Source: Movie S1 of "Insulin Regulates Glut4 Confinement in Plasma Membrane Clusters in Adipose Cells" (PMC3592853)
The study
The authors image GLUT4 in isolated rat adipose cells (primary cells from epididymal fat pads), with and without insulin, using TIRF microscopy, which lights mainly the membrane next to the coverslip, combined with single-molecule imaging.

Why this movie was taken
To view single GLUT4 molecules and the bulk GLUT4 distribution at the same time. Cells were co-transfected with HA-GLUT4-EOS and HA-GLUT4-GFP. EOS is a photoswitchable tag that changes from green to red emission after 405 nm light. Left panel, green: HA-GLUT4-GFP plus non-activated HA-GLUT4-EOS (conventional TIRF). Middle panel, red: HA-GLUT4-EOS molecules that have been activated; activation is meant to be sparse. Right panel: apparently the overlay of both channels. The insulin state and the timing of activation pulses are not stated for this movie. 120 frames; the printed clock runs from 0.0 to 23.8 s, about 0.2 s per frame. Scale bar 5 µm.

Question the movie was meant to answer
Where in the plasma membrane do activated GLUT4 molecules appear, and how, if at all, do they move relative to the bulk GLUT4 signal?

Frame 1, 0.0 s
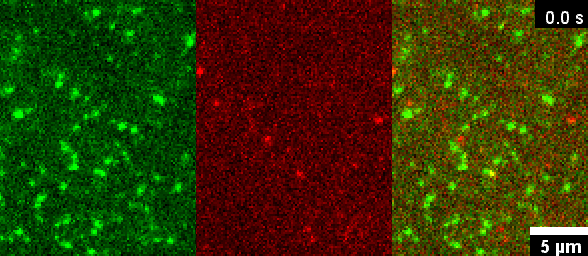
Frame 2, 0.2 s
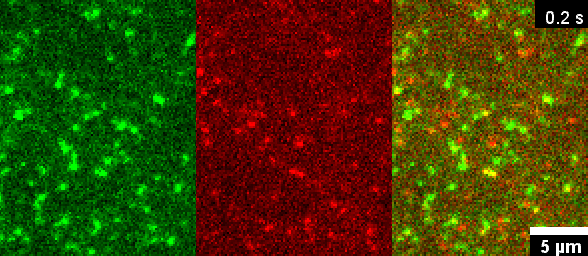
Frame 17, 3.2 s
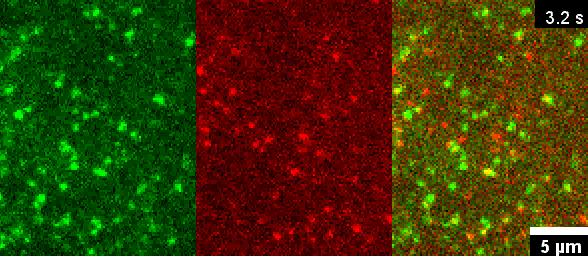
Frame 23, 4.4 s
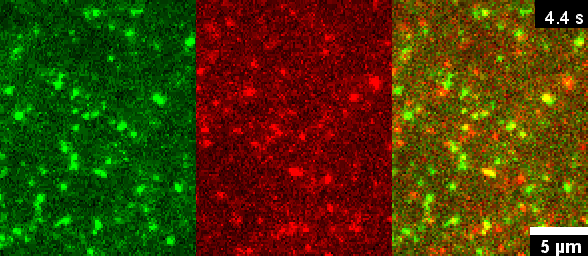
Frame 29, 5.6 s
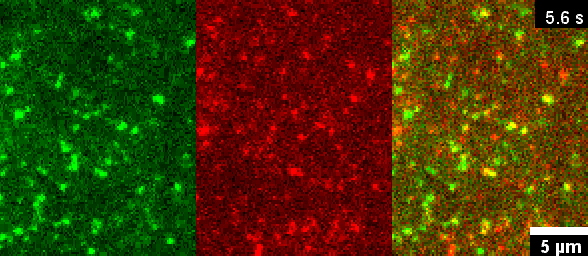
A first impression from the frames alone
A bright bulk GLUT4 punctum is nearly devoid of activated EOS while activated molecules gather beside it. The summary found activated signal here in only about a tenth of frames, less than at random off-punctum sites, although an equally bright punctum across the field shows it in nearly all. In addition, strong activated patches appear roughly 1 µm away, at 8.6 to 9.4 s and again at about 21.6 to 23.0 s, without settling on the punctum. It could be a deeper vesicle, a GFP-rich body made before or apart from EOS expression, or a closed structure that does not exchange with surface GLUT4. The contrast also argues against bulk fluorescence bleeding into the activated channel.

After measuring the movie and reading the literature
One bright GLUT4 spot shows no activated molecules
One of the brightest GLUT4 spots in this fat cell stayed without a clear activated (red) molecule through all six activation pulses; chance under sparse activation, a position slightly below the membrane, or a spot made mostly of the non-switchable tag could each explain it, and the 'gathering' beside it is just fixed neighbouring spots and brief flashes.

Tests that would settle the cause (surface anti-HA, TIRF angle, tag swap, longer activation) cannot be run on these files, and one test I could run went against the simplest explanation. I therefore claim only that one punctum in one cell is blank.

The first reader saw a bright bulk GLUT4 punctum, P, that seems to lack activated molecules while activated molecules gather beside it. The first half holds. P is second brightest of 78 green puncta, yet its red signal is at background in all six intervals between activation pulses. Q, similar in green, is red in 97% of frames. The channels agree to 0-2 px and nothing drifts. As P is strongly green without red, green leakage does not explain red at other puncta. A sensitive event counter still scores a weak event at P, so 'nearly devoid' is right and 'never' would be too strong.

The second half does not hold. Red is high 0.8-1.4 µm from P, but masking three fixed spots brings it to background. One is a separate co-labelled punctum. The two named patches start on activation pulses; one is about 1.6 µm away and breaks up within a few frames, the other sits on that neighbour. P does not repel molecules either: its red is not below background.

Why is P blank? Activation is sparse by design, so some blank puncta are expected. Among the 25 brightest, 0.4-1.7 are predicted and 1-3 are seen, depending on threshold. But among the 15 brightest, 0 of the other 14 are blank and the chance for six empty intervals is only 0.2-1.2%. Against this, P was picked as the extreme, and red follows green only weakly. I put chance at about 40%.

Two ordinary rivals remain at about 25% each. A body slightly below the membrane would be green but poorly converted, since the paper reports a more than 12-fold fall in conversion at 100 nm; P's sharpness and stillness argue mildly against it. Or P may hold mostly the GFP-tagged protein. A closed, non-exchanging structure is possible but unsupported.

One of two other movies has a similar nearly blank bright punctum (S5, red in 10% of frames); S6 does not. Figure 1a prints this cell with P green in the merge and no comment, and Figure 3a maps only clusters found through activated molecules. Incomplete and sparse conversion is a known reason for missing red partners (PMC4072926). This is a new instance of a known kind, of low interest.

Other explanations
1) Body slightly below the membrane, about 25%. For: the paper says TIRF photoconversion drops more than 12-fold at 100 nm depth while 488 nm excitation drops about 3-fold ('data not shown' there), which would give a green-only spot. Against: P is among the brightest, and its wander (0.20, 0.24 px) and half-maximum area (92 px) match co-labelled puncta. Not tested: needs TIRF-angle change or surface anti-HA.
2) GFP-rich, EOS-poor punctum, about 25%. For: the movie legend puts GFP in the green channel; a mostly non-switchable punctum needs no other assumption. Against: no direct evidence; the Figure 1 legend for the same cell names only GLUT4-EOS. P's green wing fell from 75 to 62, co-labelled T from 55 to 43, Q stayed near 74, which does not separate the cases. Not tested: needs a tag swap.
3) Closed structure that does not exchange with surface GLUT4, about 7%. Red at P is at background, not below, and no molecule was seen to enter, but entry is rare (association about 0.1 per min), so 24 s could not show it.
4) Uneven 405 nm light, misregistration or bleed-through, about 3%. Against: neighbours 1 µm away activate, offsets are 0-2 px, and Q and P are nearly equal in green but not in red.

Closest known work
PMC3592853 (opened): nearest; same cell, stationary clusters holding activated EOS, sparse activation, depth-dependent conversion. It does not discuss clusters with no activated molecule.
PMC4072926 (opened, passages): counting review; only 53-60% of mEos2 photoconverts, and co-localisation is underestimated unless that is allowed for. Same general reason for green without red; different protein and system, and the paper here used tdEOS.
PMC10600063 (opened, passages): review of GLUT4 clusters and dispersal; the passages read do not mention blank clusters.
PMC3427691 (tried, not open): 2010 report of GLUT4 clusters.
Left as new: only that one very bright punctum stayed blank through six pulses.

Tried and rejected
Misregistration and drift: rejected. Exclusion of red from P: red equals background. Ring of gathering: gone once three fixed spots are masked. First disc-minus-ring measure gave P a false dip (-7 to -10) because neighbours lay in the ring; replaced by a local median. Depth by width or wander: no difference. Green loss as a test of EOS content: inconclusive. 'Chance fully explains it', my first conclusion: weakened by the brightness-matched test. Positive control: the same measurement finds Q and (102,173) red in 97-100% of frames.

